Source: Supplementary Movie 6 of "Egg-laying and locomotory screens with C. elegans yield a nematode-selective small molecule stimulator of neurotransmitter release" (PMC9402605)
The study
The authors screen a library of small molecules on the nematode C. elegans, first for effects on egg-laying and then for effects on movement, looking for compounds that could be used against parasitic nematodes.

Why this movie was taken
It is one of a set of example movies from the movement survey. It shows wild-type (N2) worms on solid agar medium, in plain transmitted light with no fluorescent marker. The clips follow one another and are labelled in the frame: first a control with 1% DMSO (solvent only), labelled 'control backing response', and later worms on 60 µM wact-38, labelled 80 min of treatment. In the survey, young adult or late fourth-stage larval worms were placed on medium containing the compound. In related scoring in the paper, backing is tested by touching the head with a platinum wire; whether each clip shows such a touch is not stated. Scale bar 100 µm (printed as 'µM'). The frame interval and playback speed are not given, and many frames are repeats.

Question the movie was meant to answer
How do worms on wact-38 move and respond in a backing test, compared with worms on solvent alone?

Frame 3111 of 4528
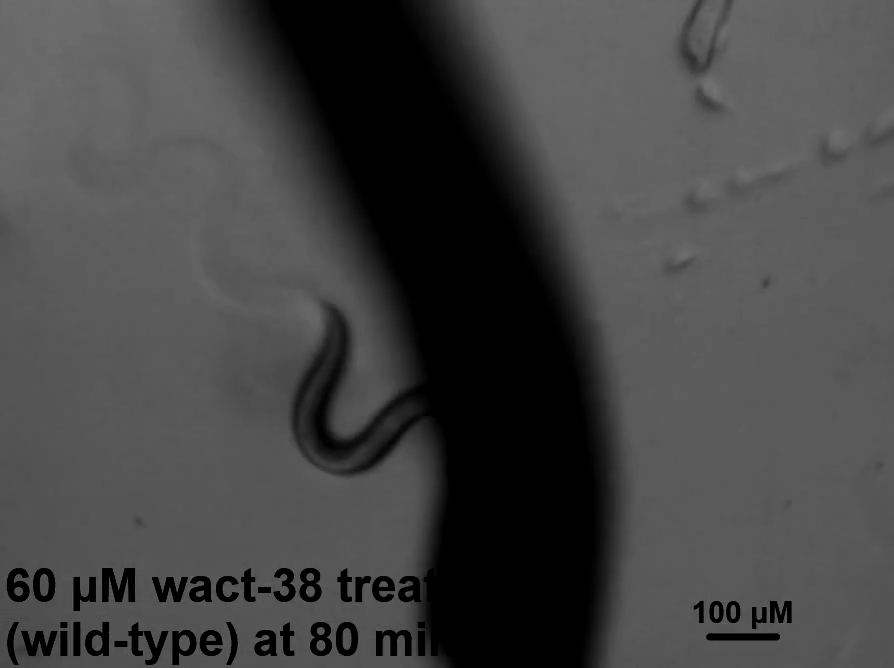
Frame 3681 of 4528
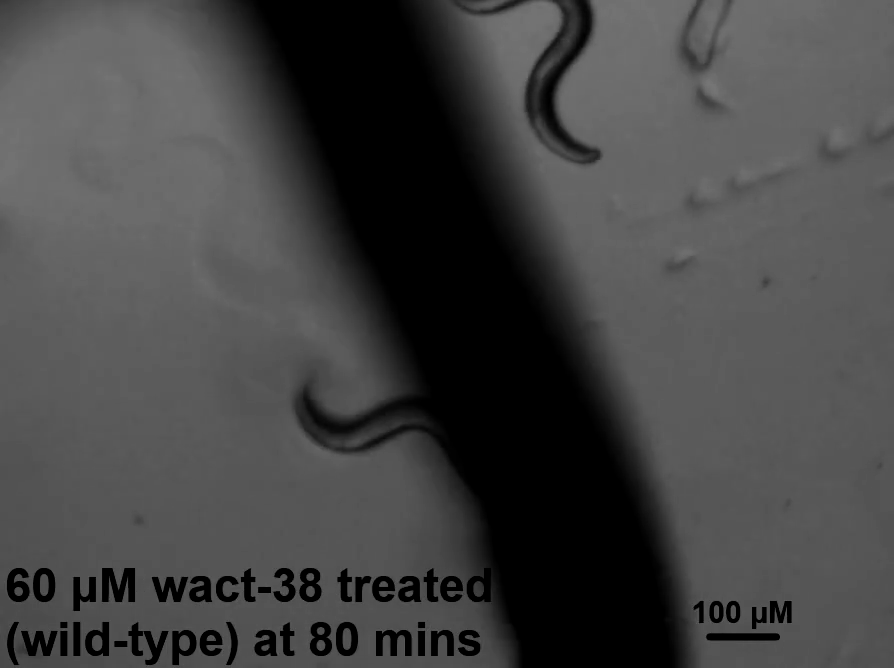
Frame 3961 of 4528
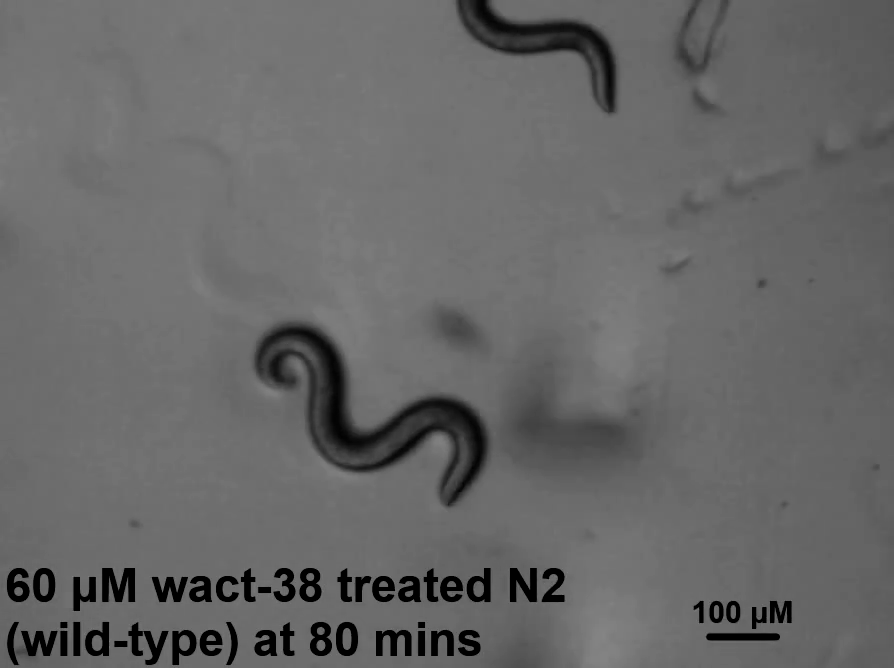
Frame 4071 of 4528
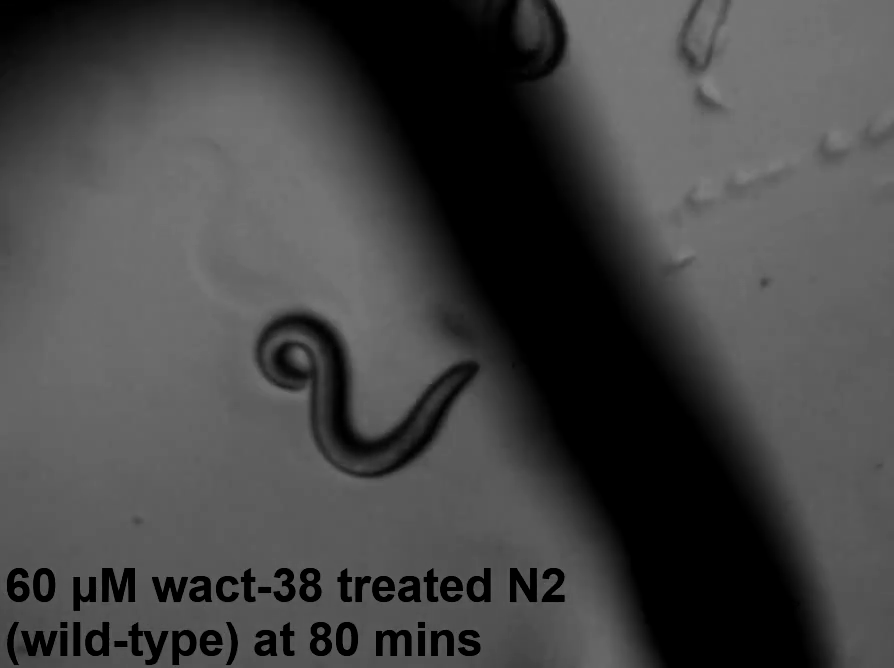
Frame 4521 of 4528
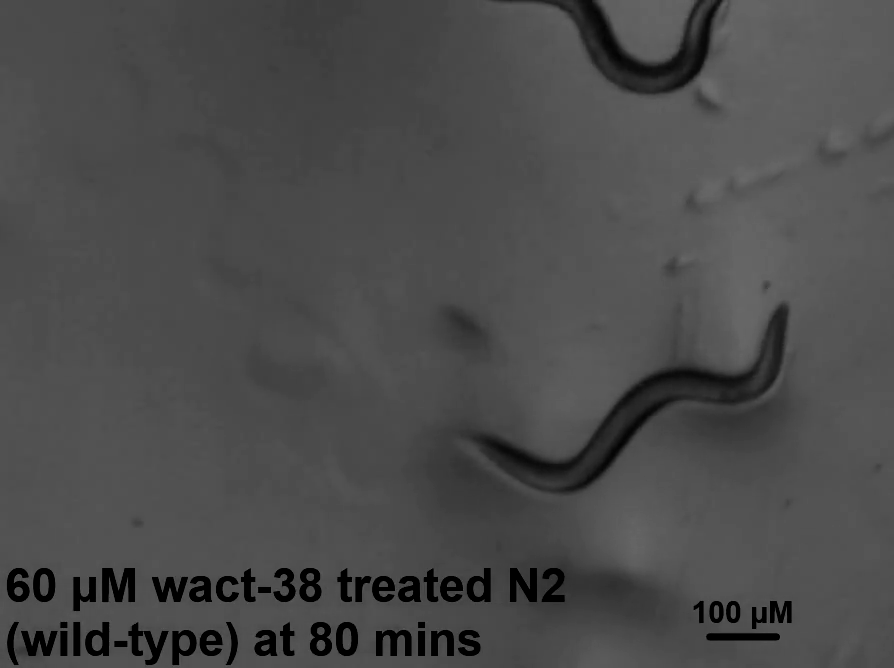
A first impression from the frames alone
On wact-38 a backing tail winds into a closed ring, as if the tail kept one bend and skipped its next half-cycle. Seen: as the treated worm backs, its tail tip goes on curling the same way until it meets the body (3961, 4004). The ring is still there at 4071 and 4133, then opens. The same tail had formed tight hooks in earlier trials (3358, 3617), apparently toward the same side. The DMSO worm also hooks its tail while backing (775), but by 905 that hook has given way to an open bend. Known: when a worm slides backward along its own track, the tail sets the path, so normal backing needs the tail to switch bending side regularly. Inference: a tail that holds one curvature sign while the body is still being pulled backward would trace a circle. The ring could therefore mark failure of the posterior dorsal-ventral switch, rather than weak muscle or absent command drive. That could also explain why reversals stall early, because the tail has curled into the body instead of leading on. It is clear in one worm only, and normal variation is possible.

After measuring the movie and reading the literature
Tail ring is probably a stalled backing hook
One of two tracked drug-treated worms once curled its tail into a closed ring while backing, but that tail had just changed bending side and both tracked solvent-only worms made a similar hook before backing further, so the ring is more likely a reversal that stopped in mid-bend than a tail unable to switch sides.

The test that would settle this cannot be run here: the movie has no usable solvent-only reversal that stops by itself at about 0.2 body length. What follows shows what happened, not its cause.

A backing worm is led by its tail, which bends to one side and then the other. The first reader saw a wact-38 worm whose tail closed into a ring and proposed that it kept one bend and skipped its next switch.

The ring is real: one event, in one of two tracked treated worms, and in neither of two tracked DMSO reversals. The tail hooks by 3929, meets the body at about 3985-4001, stays closed to about 4161 and opens at 4177-4193, over a still background.

Two supporting claims fail. The earlier hooks were on the opposite side: tail turning was mostly +100 to +220 degrees, crossed zero near 3870, and was about -240 at the ring. So this tail switched just beforehand. Nor is the hook exceptionally deep: both DMSO reversals had one, peaking at -276 and -191 degrees, against -233 at 3977 and roughly -283 at 3985. The controls kept sliding, and the opposite bend came after 0.37 body length in one and at least 0.28 in the other. The treated worm slid 0.21-0.25 and stopped, so no switch was yet due. The ring opened as it went forward, and the tail later bent the other way.

The simplest account is a hook left in place and tightened when the reversal stalled. The ring is unlikely to have caused the stall, because both treated worms also stopped without one.

Some measurements go against a wholly ordinary reading. The ringing hook lasted over 280 file frames, against 70-80 in the controls. The same worm held an opposite-side hook for about 270 frames after a similarly short reversal. The bend also grew from 3961 to 4001 with little sliding. Tail contraction was therefore maintained, and a drug effect that prolongs it remains possible. Against that, the other treated worm's tail changed sign repeatedly between -188 and +124 degrees, and playback speed may differ between clips.

The paper already names wact-38 reversal-defective, uses this movie as the example, scores no coiling for it, and calls the phenotype subtle. I found no description of tail posture in the searched text and supplements. The nearest mechanism papers opened concern backward-driving motor neurons; nothing in this movie points to those cells. What remains new is a posture in one worm.

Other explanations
1. Tail cannot make its next dorsal-ventral switch (first reader), about 10%. For: one sign held >280 file frames. Against: switches + to - just before; both sides used in different trials; the other treated worm's tail changes sign many times; backing never exceeded a control half-cycle, so no switch was yet due.
2. Prolonged or stronger posterior contraction on wact-38, with a stall from the same cause, about 18%. For: two long holds in one worm, bend grows as sliding slows; wact-38 stimulates egg-laying (only loosely related). Against: the other treated worm shows no long deep hook; Fig. 2 scores 'n' for coiler and shrinker; DMSO 1 hooks as deeply; no stalled control for comparison.
3. The ring jams the tail and causes the stall, about 5%. Against: reversals also stop without a ring in both treated worms, and backing had slowed before contact.
4. Artefact of stage, focus or splicing, under 2%.

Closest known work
Nearest: PMC9402605 (opened), same movie; names the reversal defect. What is left as new is only the tail posture in one worm.
PMC5780044 (opened, passages): A-class motor neurons as oscillators for backward, posterior-to-anterior bends; local ablation gives local defects. Same: tail-led backing. Differs: no drug, no tail ring in the passages.
PMC7986531 (opened, passages): GABA inhibition is not needed for alternation in slow undulation, but is for rapid alternation. Differs: mutants, shrinking.
PMC6231761 (opened, passages): activating DA9 bends the tail dorsally by ~80 deg. Differs: optogenetic.
PMC6173582 (opened, passages): AS neurons affect dorsal-ventral coordination. Differs: no backing ring in the passages.
PMC6062986, PMC3614513: abstracts only; escape reversal and omega turn.
The wact-38 search returned only the source paper and other wact compounds.

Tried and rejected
Automatic midlines failed once the ring closed (3993-4033) and cutting the contact did not help, so later turning is judged by eye. Head-to-ring arc length after 4129 was discarded because debris past the head was included. DMSO 1 was corrected for panning from 721; earlier registration was unreliable. Midbody slip at 3873-3881 was ignored because label text joined the mask. The tail-only slip in a check is rough: the wire touches the worm and some frames are mistraced. Ventral or dorsal side could not be set for treated worms; in both DMSO reversals the hook is on the image side of the following omega turn, which suggests ventral (inference). Frame interval unknown, so durations are in file frames and may not be comparable between clips. My first draft called long holding a single event; a check showed a second, and I lowered the main probability from 75 to 65%.

